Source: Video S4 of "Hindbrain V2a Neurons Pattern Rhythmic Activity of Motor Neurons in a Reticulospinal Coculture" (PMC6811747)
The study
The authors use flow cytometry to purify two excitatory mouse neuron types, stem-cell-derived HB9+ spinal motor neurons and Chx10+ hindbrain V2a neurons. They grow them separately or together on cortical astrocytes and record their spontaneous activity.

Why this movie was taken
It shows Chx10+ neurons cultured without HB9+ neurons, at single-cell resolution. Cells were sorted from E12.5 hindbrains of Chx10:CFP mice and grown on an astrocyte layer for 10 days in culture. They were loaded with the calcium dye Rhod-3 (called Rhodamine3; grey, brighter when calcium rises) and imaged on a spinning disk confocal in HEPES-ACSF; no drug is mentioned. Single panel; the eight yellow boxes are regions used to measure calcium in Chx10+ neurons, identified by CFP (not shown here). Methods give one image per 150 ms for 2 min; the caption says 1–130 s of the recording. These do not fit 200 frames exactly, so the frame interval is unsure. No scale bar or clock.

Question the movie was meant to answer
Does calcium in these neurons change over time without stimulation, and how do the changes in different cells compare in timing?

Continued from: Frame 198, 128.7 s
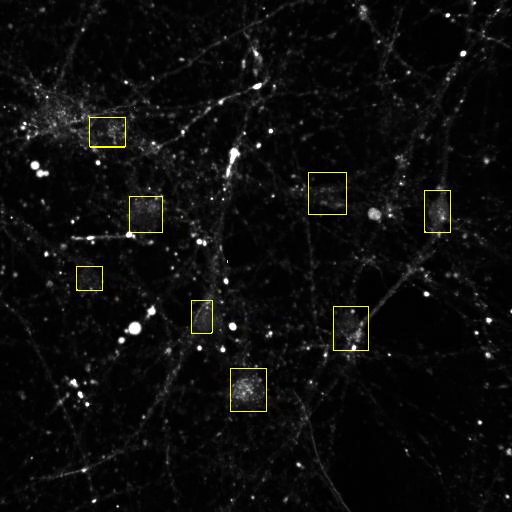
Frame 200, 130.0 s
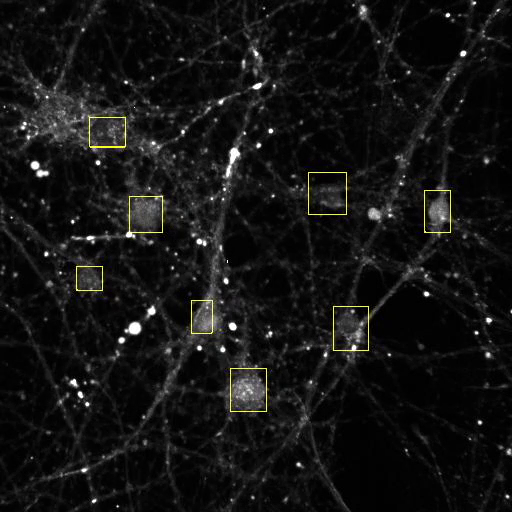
The V2a neurons have fired a tenth shared burst, within about 0.7 s of the outer right-hand cell's weak activity at 128.7 s. By 129.4 s calcium is up in all eight boxed somata and in neurites across the field, about 11 s after the ninth burst. The outer cell has now been visibly early in eight of ten bursts, all but the second and fifth, so it is probably recruited early. Whether it ignites the network remains open, since at 73.0 s it fired without a burst.

Calcium is still rising at 130.0 s in the neurites and in all the boxed cells, including the dimmer upper and lower somata of the right-hand group. The recording ends before recovery.

Without any mentioned stimulus or HB9+ cells, these neurons thus burst together repeatedly, at irregular gaps of about 9 to 21 s, with weak single-cell firing in some of the pauses. Recurrent glutamate release is the likeliest coupling, but blocking its receptors in this culture would be needed to show it.

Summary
Hindbrain V2a neurons, grown for 10 days on astrocytes without HB9+ cells, behaved as a coupled, self-igniting network. They rested at low calcium (1.0 s), then fired ten shared bursts, first visible at about 8.8, 24.3, 33.4, 43.1, 63.9, 83.3, 93.7, 109.3, 118.3 and 129.4 s. In each, calcium rose within one or two frames in all eight boxed somata and in neurites across the field. Firing probably opened voltage-gated calcium channels, and glutamate released between neurons probably spread it; in brainstem slices local Chx10 neurons do excite one another (PMC8715053). Calcium then fell over about 4-6 s, as pumps and exchangers presumably cleared it, and did not visibly accumulate across bursts. Gaps of about 9-21 s, with no steady trend, fit a recovery period followed by a variable wait for enough cells to fire by chance. Between bursts single cells sometimes fired alone: the outer right-hand cell at 73.0 s and, more weakly, the middle cell at about 79-80 and 106.7 s. The last burst was still in progress at 130.0 s.

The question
Yes: calcium changes repeatedly without any mentioned stimulus, and all boxed cells rise together, within about 0.7-1.3 s. The clearest evidence is the steps from 8.1 to 8.8, 23.7 to 24.3, 42.5 to 43.1 and 117.7 to 118.3 s; frames such as 63.2 s show the network near rest between bursts. The authors' astrocyte-only movie shows scattered local flickers and no field-wide event, so the shared rise is not what glia alone do. The order of cells is partly resolved: the outer right-hand cell is usually one frame ahead, while the order of the others is mostly unresolved, and the frame interval is unsure. The movie does not show the coupling mechanism or, without a matched comparison culture, any effect of HB9+ cells. In the authors' HB9+/Chx10+ coculture clips, shared events recur before an AMPA-receptor blocker and none is evident during it, which makes glutamate likely here but does not test this culture.

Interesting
1. The outer right-hand neuron was visibly active one frame before eight of ten bursts (8.1, 32.8, 42.5, 82.7, 108.6, 117.7 and 128.7 s; faintly 93.1 s), but not before the second or fifth, and at 73.0 s it fired with no burst following. I am confident it is recruited early; its firing is neither always visible beforehand nor sufficient. Cortical cultures also contain early-firing "leader" neurons (PMC3704672). Faster imaging, then stimulating or silencing this cell alone, would test whether it drives bursts.

2. Gaps varied about twofold, yet none was clearly shorter than about 9 s, although calcium was low several seconds earlier. Vesicle refilling or a slow potassium current could impose a minimum recovery; in disinhibited cortical cultures a refractory period plus chance triggering describes the timing of burst groups (PMC3795681). Confidence is low with nine gaps. Longer recordings, stimulation at set delays and potassium-channel blockers would test it.

3. Recovery differed consistently: about 1.9 s after onset the left, upper left and lowest somata were usually at 25-50% of peak, but the middle and three right-hand somata at 50-80%. Within the middle and outer cells, processes faded before the soma. This could reflect burst length, buffering, pumps, cell volume or V2a subtype. I am fairly sure of the order, unsure of the cause. Patch recording during imaging, then staining for subtype markers, would separate these.

